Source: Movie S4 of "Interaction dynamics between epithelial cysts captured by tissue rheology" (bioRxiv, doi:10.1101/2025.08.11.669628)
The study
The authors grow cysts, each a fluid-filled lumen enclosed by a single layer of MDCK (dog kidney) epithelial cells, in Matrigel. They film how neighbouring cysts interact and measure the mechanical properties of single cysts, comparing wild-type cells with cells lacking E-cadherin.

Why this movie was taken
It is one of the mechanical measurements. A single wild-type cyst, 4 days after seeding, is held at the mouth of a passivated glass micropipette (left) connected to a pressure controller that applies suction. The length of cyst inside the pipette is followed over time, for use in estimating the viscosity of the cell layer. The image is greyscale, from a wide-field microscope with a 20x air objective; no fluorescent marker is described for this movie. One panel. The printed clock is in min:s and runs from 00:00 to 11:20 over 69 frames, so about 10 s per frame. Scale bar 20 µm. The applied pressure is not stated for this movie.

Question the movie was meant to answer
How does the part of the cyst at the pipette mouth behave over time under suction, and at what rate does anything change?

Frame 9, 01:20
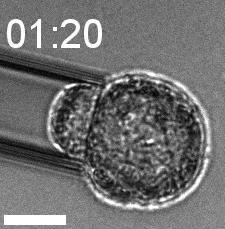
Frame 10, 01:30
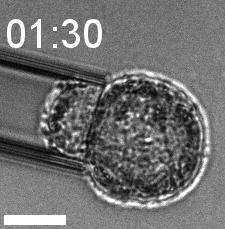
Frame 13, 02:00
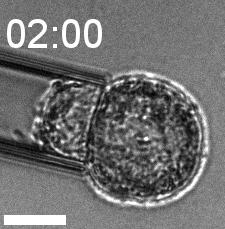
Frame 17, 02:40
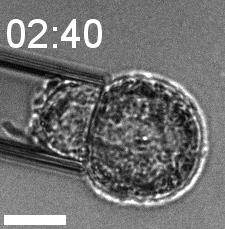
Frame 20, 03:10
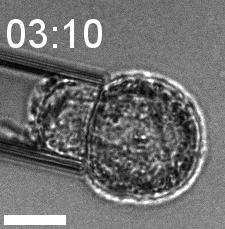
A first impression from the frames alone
The tip loses its smooth outer rim within 10 s of the jump and never regains it, even after recoil. Frames: at 01:20 the stretched cap still has a bright, continuous rim like that of the body. By 01:30 it is broken into bumps, and it stays irregular through recoil to 11:20, while the body edge and part of the tongue's lower flank near the mouth stay smooth. Inference: ordinary blebs should heal over minutes, so a lasting, local loss fits a delayed tear of an outer coat (basement membrane or residual Matrigel) or lasting damage to basal cortex. If a coat tore, the 01:20-01:30 advance is partly a failure event, and the later creep reports exposed cells rather than the intact cyst wall.

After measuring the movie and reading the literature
Stronger suction roughens the tip of a cyst
In one hollow ball of kidney cells, a harder pull into a glass pipette turned the smooth leading surface bumpy within 10 seconds, and it was still bumpy three minutes after springing partly back; it looks like membrane blebbing, but no marker was used, so neither blebs nor a torn outer coat is proven.

What is untested comes first. There is one cyst, one strong pull, no stain, no stated pressure, 10 s sampling and no full release. Blebs and a torn coat cannot be told apart decisively here.

What is seen: at 01:20 the stretched cap is smooth (contour rms 0.11 µm); at 01:30 it is bumpy (0.27 µm), with group medians of 0.28-0.58 µm to the end, against 0.14-0.25 µm for the free edge. Focus does not explain this. Of 60 later frames, 50-53 exceed the 95th percentile of smooth Movie S3 at the two thresholds that trace the smooth cap well; at two higher thresholds, which fail on that cap, only 7-12 do.

S3 very probably shows the same cyst minutes earlier (correlation 0.92), at a similar tongue length within about 1 µm. No bumps formed (0 of 1). Its rim brightness still fell, 0.80 to 0.47. So the bumps are informative, but loss of the bright rim is not.

'Not even after recoil' needs narrowing. The bumps do remain in 19 of 19 frames after recoil at the two good thresholds, but the tip returns only to its position at frame 10, never to where it had been smooth. Recovery is untested.

I favour blebbing, about 60%. Tubes grow and change beside the walls, and new small bumps appear after recoil. S5 shows basal blebs beside a wound for up to 5 min. Suction-induced blebs are known in single cells, where blebs after trypsin take 10-15 min to resolve, so lasting roughness does not exclude them. Against this, the contour pattern is fairly stable after recoil, and its decay under suction is no faster than noise in S3. The renewal is judged by eye from a few structures.

A torn coat keeps about 25%. Laminin lines older cysts and blebs may pass through gaps. No torn edge is visible, and the advance slows steadily (11.6, 3.9, 1.45, 0.86 µm/min), with no resolved failure step.

I looked for evidence that late creep misreports the cell layer. Two inner lines moved more slowly than the edge, but other lines gave anything from 0.00 to 0.88 µm/min, and S3 has a similar inner line without bumps. That claim is withdrawn; the reader's point about creep is open.

The paper prints smooth and bumpy frames in Fig. 3C without comment, and its model has no failure element. The nearest known work is PMC4255193. This is a new case of a known kind at most: probable blebbing on the basal face of one aspirated cyst.

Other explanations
1. Tear of basement membrane or residual Matrigel at the tip, about 25%. For: local onset one frame after the step, free edge stays smooth, laminin lines the basal side of day 6 doublets, and blebs passing a coat need gaps in it, so this can coexist with blebs. Against or neutral: no torn edge, collar or shed sheet seen; a bright rim is not a coat marker; advance slows without a visible break (11.6, 3.9, 1.45, 0.86 µm/min), though 10 s sampling could hide one.
2. Lasting damage or death of tip cells, about 10%. For: roughness remains 3 min after recoil, and the contour pattern is fairly stable then. Against: tip cells do not collapse or disperse.
3. Outlines of separating or sliding cells, about 5%. For: late lobes (frames 43-53) are nearly cell-sized. Against: first bumps are much smaller.
4. Focus, debris or display, below 3%.
The premise that ordinary blebs would have healed is unsafe: PMC4255193 reports blebs after trypsin resolving in 10-15 min, and S5 blebs are present at 5 min.

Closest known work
Nearest, PMC4255193 (opened, passages): stepwise suction on single stem cells detaches membrane from cortex at 0.15-0.71 kPa, with a jump in aspirated length and one or several blebs in the pipette. Same: suction-induced blebs on the aspirated face. Differs: single cells, no lumen or basal side. Left as new: only the setting, the basal face of one epithelial cyst, if the bumps are blebs.
PMC4684506 (opened, passages): poorly developed basement membranes of breast acini fracture on swelling; developed ones bear about 20 nN. Same: mechanical limit of the coat. Differs: AFM and swelling, no suction, no blebs.
PMC12238380 (opened, passages): MDCK cysts and pipette surface tension; no tip blebbing in the passages found.
PMC5709380, PMC8070162, PMC10045894, PMC2912296: abstracts only. 8 searches found no report of a blebbing basal face in an aspirated cyst; only open PMC titles and abstracts were covered.

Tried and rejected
Viscosity bias of 1.3-1.7 from the inner line: withdrawn, depends on the ridge chosen. Inner line as evidence that bumps lie outside the cortex: withdrawn, a similar line is present in smooth S3. Contour autocorrelation as proof of turnover: rejected, S3 noise decays as fast and the post-recoil pattern is stable. First contour detector: too noisy. Fourth-order fit: hides two-lobed tips (0.19 µm at frames 51-55). Thresholds 20 and 24: fail on the smooth control. Automatic mouth detection failed in most frames. Rim brightness as a coat marker: falls in the smooth control. Body rms of 0.00 in frames 1-8 is an edge-of-window artefact; frame 24 (2.13 µm) is distorted by a thin tube. At frame 9 the body edge (0.27) read rougher than the tip (0.11), which shows the noise of a single frame.

